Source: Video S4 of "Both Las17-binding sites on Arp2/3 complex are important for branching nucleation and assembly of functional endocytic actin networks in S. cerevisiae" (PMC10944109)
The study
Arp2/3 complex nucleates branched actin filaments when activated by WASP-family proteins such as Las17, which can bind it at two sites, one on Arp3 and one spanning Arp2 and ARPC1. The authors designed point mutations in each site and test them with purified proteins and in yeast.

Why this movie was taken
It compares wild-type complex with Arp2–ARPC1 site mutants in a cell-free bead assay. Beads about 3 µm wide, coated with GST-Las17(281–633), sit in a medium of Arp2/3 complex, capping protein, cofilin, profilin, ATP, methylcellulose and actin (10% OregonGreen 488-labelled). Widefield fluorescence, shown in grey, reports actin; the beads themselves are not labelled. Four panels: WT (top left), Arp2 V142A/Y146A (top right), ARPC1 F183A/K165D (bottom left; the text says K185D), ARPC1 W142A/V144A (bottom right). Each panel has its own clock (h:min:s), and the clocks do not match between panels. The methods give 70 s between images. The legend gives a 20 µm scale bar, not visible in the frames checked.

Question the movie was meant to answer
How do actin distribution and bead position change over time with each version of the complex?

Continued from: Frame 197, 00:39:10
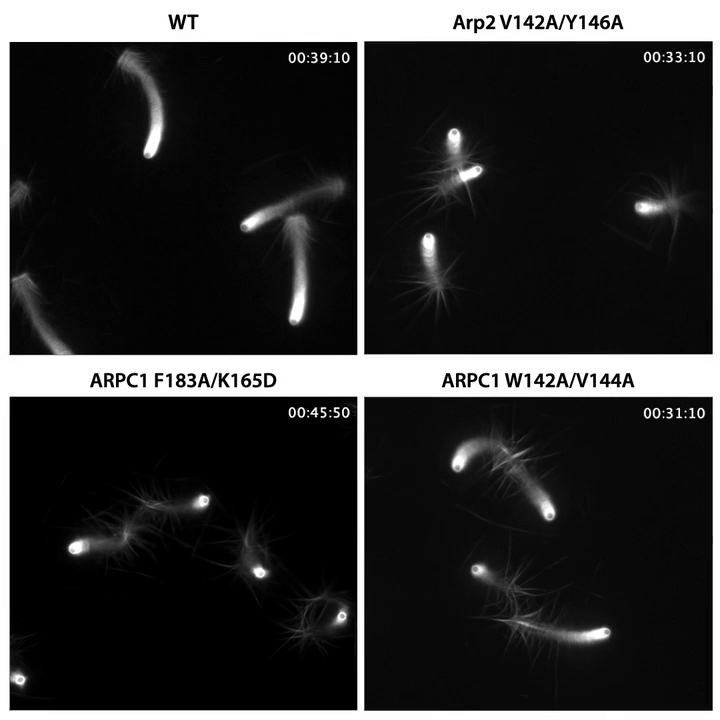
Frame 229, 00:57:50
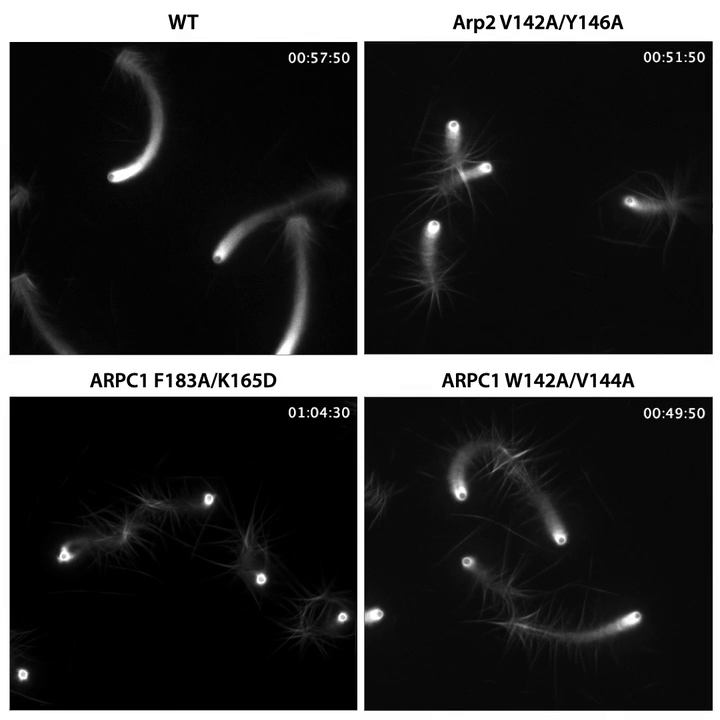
Assembly and loss now balance differently in each network, and over this equal 18 min 40 s the versions separate clearly. Wild-type complex still rebuilds faster than the network thins: its two beads in view curve forward about 20 µm, only slightly slower than in the previous interval, with dense actin behind them, while a third leaves the field.

ARPC1 W142A/V144A keeps working with partial reserve. Three beads cover about three-fifths to four-fifths of the wild-type distance and the weakest about a quarter to a third. Their older tails dim and grow fringes of spikes well beyond the shell remnants. A fifth bead enters, led by its dim core.

Arp2 V142A/Y146A beads creep about a fifth to a third as far, their tails thinning behind rimmed beads. In F183A/K165D, the leading bead reaches about a quarter, but the others move a tenth or so, or stall. The leader loses its dense tail, its rim becomes jagged and it begins to veer off its tail axis, suggesting that assembly has split into competing patches.

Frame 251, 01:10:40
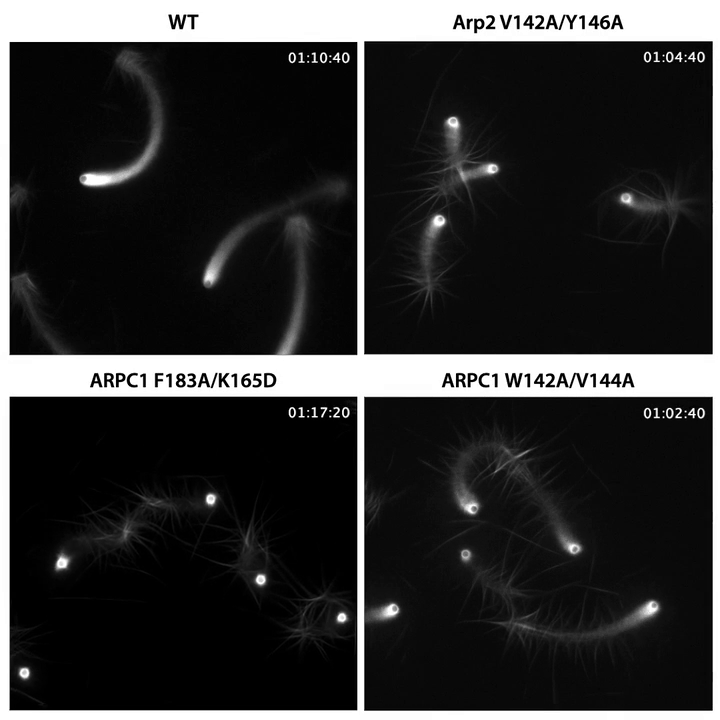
Wild-type complex still turns new network into thrust, while the mutants run down at different rates over an equal 12 min 50 s. Wild-type beads cover about 13–14 µm, with dense actin behind them. Their pace is close to that of the previous interval but below the first half hour, so monomer supply or network renewal may be slipping a little.

In F183A/K165D, the leading bead completes its turn off its old tail axis, covering about a quarter of the wild-type distance. Its jagged rim becomes more compact as it turns, though still angular, which fits the earlier idea that competing assembly patches give way to a new dominant side. The other beads are nearly stalled inside bright rims.

Arp2 V142A/Y146A beads mostly creep about a sixth to a quarter as far, their tails thinning. Four ARPC1 W142A/V144A beads keep roughly half to three-quarters of wild-type travel. The weakest manages a quarter, and its rim dims as a gap opens before its tail, so here surface assembly itself is probably failing, unlike in the bright-rimmed F183A/K165D beads.

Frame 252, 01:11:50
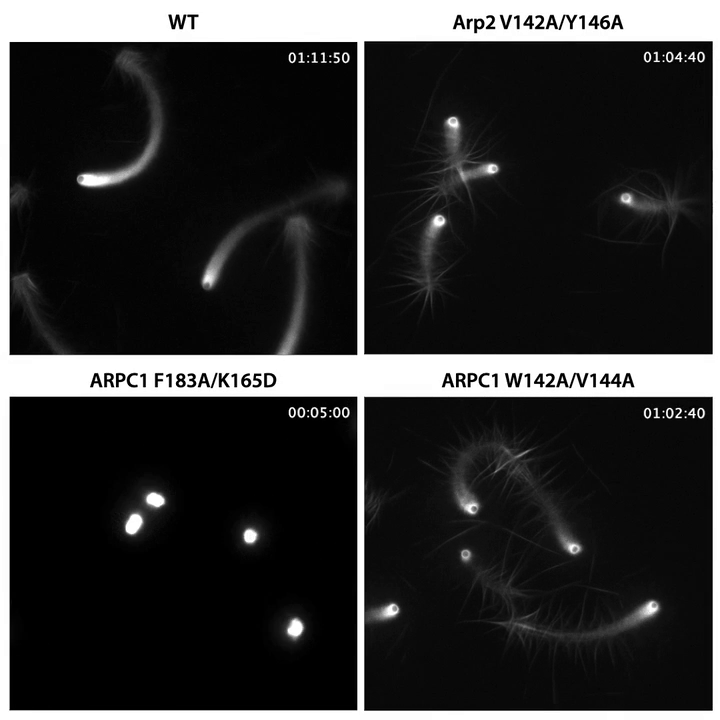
Only wild-type gains time here, one 70 s step in which its beads shift about 1 µm, in line with their earlier pace. The Arp2-mutant and ARPC1 W142A/V144A panels hold their last image, and F183A/K165D has restarted at 00:05:00, so its actin has not condensed back into shells.

Setting this mutant's start against its 1:17 end gives its total output. Its four original beads end only about 7–12 bead diameters from where they began, while the paths of the two wild-type beads still in view, about 72–78 µm, are roughly two to three and a half times longer, despite slightly less clock time. The spiky networks still sit at or close to the starting masses, so the old actin has stayed nearly anchored. The compact actin now around the beads becomes narrow rims by the end: the complex builds a dense first shell, but probably branches too slowly to renew it. As a replay, this is no independent confirmation.

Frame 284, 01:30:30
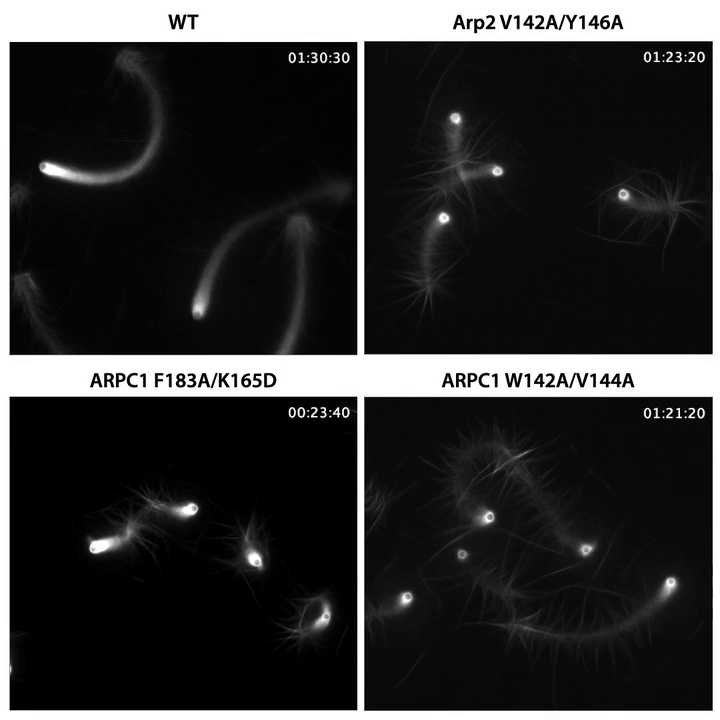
Wild-type complex is still pushing beads, but its motor has slowed gradually. Two beads move about 15–19 µm in 18 min 40 s, roughly 70–80% of their pace at 25–39 minutes and 60–75% of their first ten minutes. Dense tails persist behind the beads, so polarity holds; a falling supply of usable monomer, or of Arp2/3 complex held in old network, could explain it. In another bead system, speed also declines slowly when components are abundant, and aging of actin was implicated [PMC10152149].

Over the same time, ARPC1 W142A/V144A loses its reserve unevenly. One bead manages about four-fifths of the wild-type distance, three about a third to a half, and the dim-rimmed bead barely moves. Tails near the slowing beads nearly vanish, leaving mainly rims and spikes, so loss now outruns replacement. Arp2 V142A/Y146A beads creep about a tenth to a seventh as far.

F183A/K165D replays its start: shells open, spikes follow, and its two best young beads roughly match late wild type. That flatters the mutant, because wild type has slowed.

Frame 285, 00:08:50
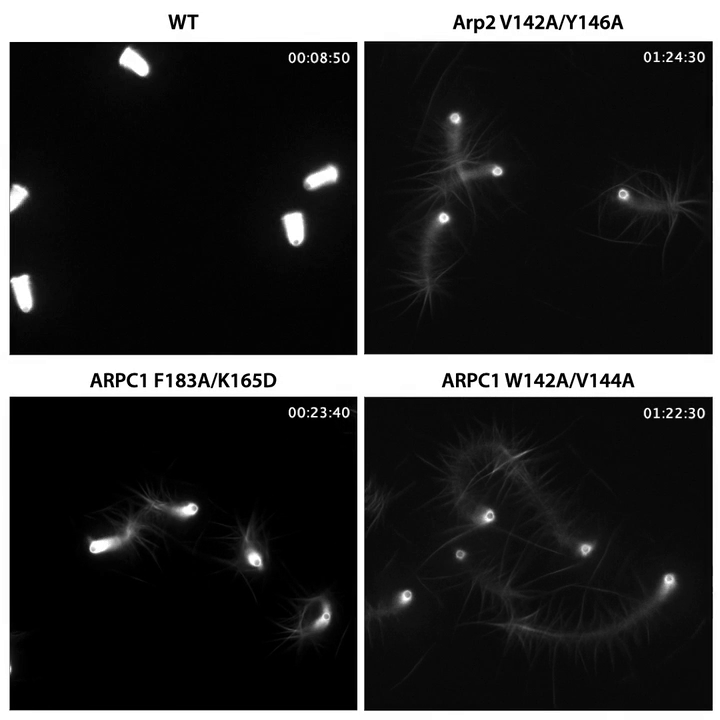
Little new biology passes: wild type has restarted at 8:50, so its actin has not collapsed, and F183A/K165D holds its last image. The other two mutants gain one 70 s step, in which Arp2 V142A/Y146A beads barely move and W142A/V144A beads shift too little to interpret.

Setting wild-type start against end shows that its beads steer individually. Beads that began behind nearly straight, short tails have left long arcs: one turned well over 90° and the nearer of the two on the opposite side bent the other way, despite being deflected for a time by its neighbour's rim. Opposite bends within one field argue against a common flow or a fixed handedness of the network, so each bead probably keeps a lasting asymmetry in assembly across its surface or in its link to the tail.

That deflected bead's old end, and the tail joined to it, sits about 8 µm, nearly three bead diameters, from where it began. Old network is thus held in place only loosely: it can be pushed when its bead is obstructed, though far less than the beads travel.

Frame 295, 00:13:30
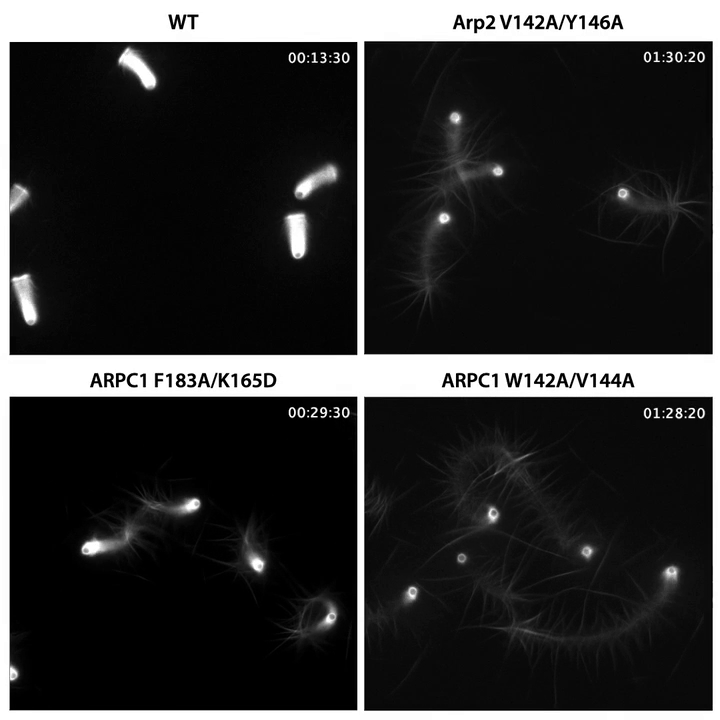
Young wild-type complex again turns dense assembly into travel: four beads advance about 6–7 µm in 280 s while their flared rear rims stay put and dim. Two of these tails already curve, in opposite senses relative to travel. Steering therefore begins within minutes of symmetry breaking, supporting individual, lasting asymmetry in each bead's assembly. These are replayed beads, not a repeat.

F183A/K165D beads in view throughout cover about a quarter to half of the distance expected at wild-type pace. The best keeps dense actin behind it, while its older tail thins.

Late Arp2 V142A/Y146A beads barely move in 350 s despite bright rims. W142A/V144A is split: three beads still travel about 2.5–4 µm, close to late wild-type pace at best, one has almost stopped inside a bright rim, and the dim-rimmed bead, detached from its tail, shifts about 1 µm back toward that tail while neighbouring actin stays still. This last shift is probably passive drift rather than propulsion, a sign that it has lost its tail anchor.

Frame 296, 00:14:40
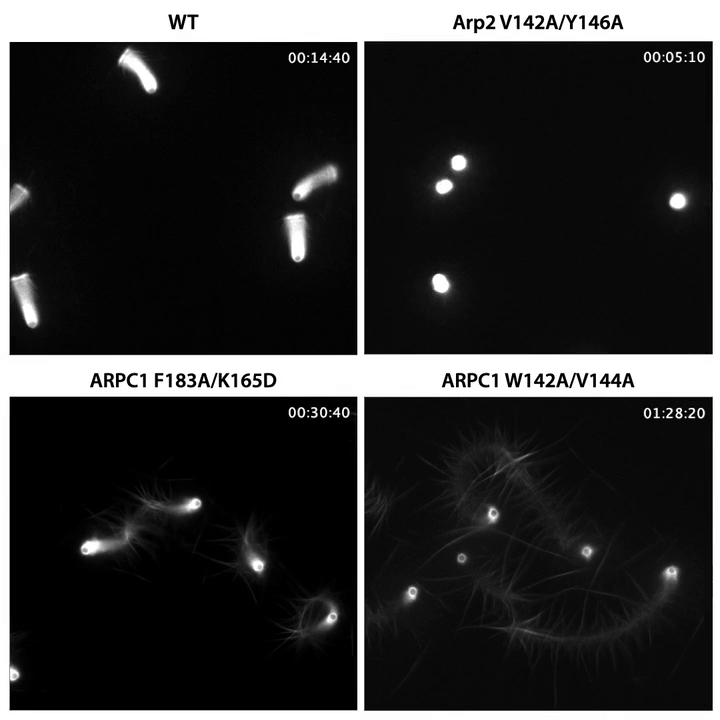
Wild-type complex keeps pushing: in one 70 s step its four beads advance about 1.5–2 µm, matching their earlier pace, while F183A/K165D beads barely shift. ARPC1 W142A/V144A holds its last image. The Arp2 V142A/Y146A panel has restarted at 5:10, so its spiky networks have not collapsed.

The restart gives this mutant's total output. Its complex begins with dense, compact actin shells, yet after 85 minutes the beads sit only about 8–9 bead diameters away, with narrow rims and thin tails. That resembles F183A/K165D, so damage to either the Arp2 or the ARPC1 part of the Las17 site can spare early assembly but cripple sustained propulsion. The final spiky centres lie close to the starting shells, confirming that old actin mostly stays put. Very faint wisps may already fringe the shells, especially one slightly elongated mass, so filament escape could begin as early as symmetry breaking.

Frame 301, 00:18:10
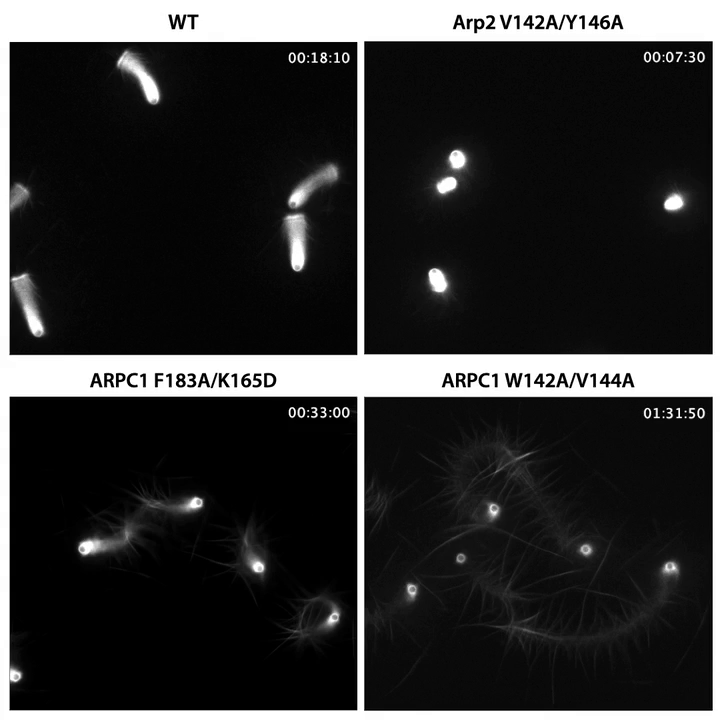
Arp2 V142A/Y146A shells are breaking symmetry again in this replay. Between 5:10 and 7:30 the compact actin masses stretch, and dim bead spots now emerge at one end of two of them, showing where the shell has yielded. Fine wisps become clearer around the masses as they open, so long filaments escape at or very near symmetry breaking.

Wild-type complex keeps its early pace: four beads advance about 4.5–5.5 µm in 210 s with dense actin behind them. One bead has closed to within about a bead width of a neighbour's old rear rim, and neither old end has yet moved. This is the approach that, in the earlier passes, ended with the bead's own tail sliding back, so the backward push begins only once the bead meets resistance.

F183A/K165D beads creep at roughly a quarter to two-fifths of wild-type pace. Late W142A/V144A beads manage up to about two-fifths, while one bright-rimmed bead and the dim-rimmed bead are nearly still.

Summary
In this purified motor, Las17 on the bead recruits actin monomers and activates Arp2/3 complex. Branched network forms at the bead surface, and its continued growth pushes the bead away from mostly stationary old actin, which then thins.

Wild-type beads already had short, dense tails at 8:50. They moved along individual curves past 1:30, slowing gradually from about 1.4 to 0.7–1.0 µm/min (scaled from a companion movie's bar). Falling monomer or free Arp2/3 complex, or aging of the proteins, could explain this.

All three mutants formed dense actin shells by about 5 min. Beads left the opened shells by about 6–8 min, and spikes grew from the old actin from about 7:30–10 min, probably long filaments bundled in methylcellulose. Arp2 V142A/Y146A and ARPC1 F183A/K165D beads slowed to a creep over the next hour. Tails thinned while actin rims persisted. One ARPC1 W142A/V144A bead matched wild type until about 30 min and two others ran at about four-fifths; by 1:30 two of five had nearly stopped and three moved slowly. Sparser branching that cannot keep pace with network loss is my likely explanation. Panel restarts are replays, not independent repeats.

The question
The movie answers the descriptive question clearly for these beads. Wild type keeps dense, cohesive tails and travels farthest, 87–97 µm in the two beads followed throughout (8:50, 18:10, 1:30:30). Mutants start with compact actin (5:00–5:30), then develop spikes. Arp2 V142A/Y146A and F183A/K165D beads end only about 20–36 µm from their starts, with bright rims and weak tails (1:17:30, 1:17:20). W142A/V144A travels farther but loses its tails later (1:02:40, 1:16:40, 1:31:50).

It answers the mechanism only partly. Branch density and Las17 binding are not visible, there is one field with few beads per version, and clock zeros may differ. Early saturation and bleaching limit intensity comparisons, and the K165D/K185D label is unresolved.

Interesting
1. One W142A/V144A bead initially matches wild-type speed despite spikes. Filament escape may therefore not itself reduce thrust. Spikes also grow from beads without Arp2/3 complex in Video S5, so some may be Las17-made, unbranched filaments. Only moderately sure, from one bead. Vary capping protein and methylcellulose, then measure spikes, branch density by electron microscopy and speed.

2. Actin rims outlast tails and movement, so surface actin and propulsion can separate. Thin rims also sit on beads without Arp2/3 complex (Video S5), and Las17 fragments nucleate actin alone [PMC5026357], so rims need not report branching. Sure of the pattern, unsure of the cause. Photobleach rims, or add differently labelled actin late; adding fresh monomer or Arp2/3 complex would test depletion.

3. Networks steer beads individually: wild-type tails bend in opposite senses, and one F183A/K165D bead veers off its tail axis as its rim becomes jagged. Assembly may be uneven, with stiff tails holding direction. One wild-type bead met a neighbour's rear at about 21:40; by 29 min its own old end had been pushed back about 8 µm while the neighbour's moved only 1–2 µm, which favours recoil of its own tail. Curvature and recoil are clear; the causes are tentative. Map Las17 on beads, track rotation with marked beads, and stage collisions.

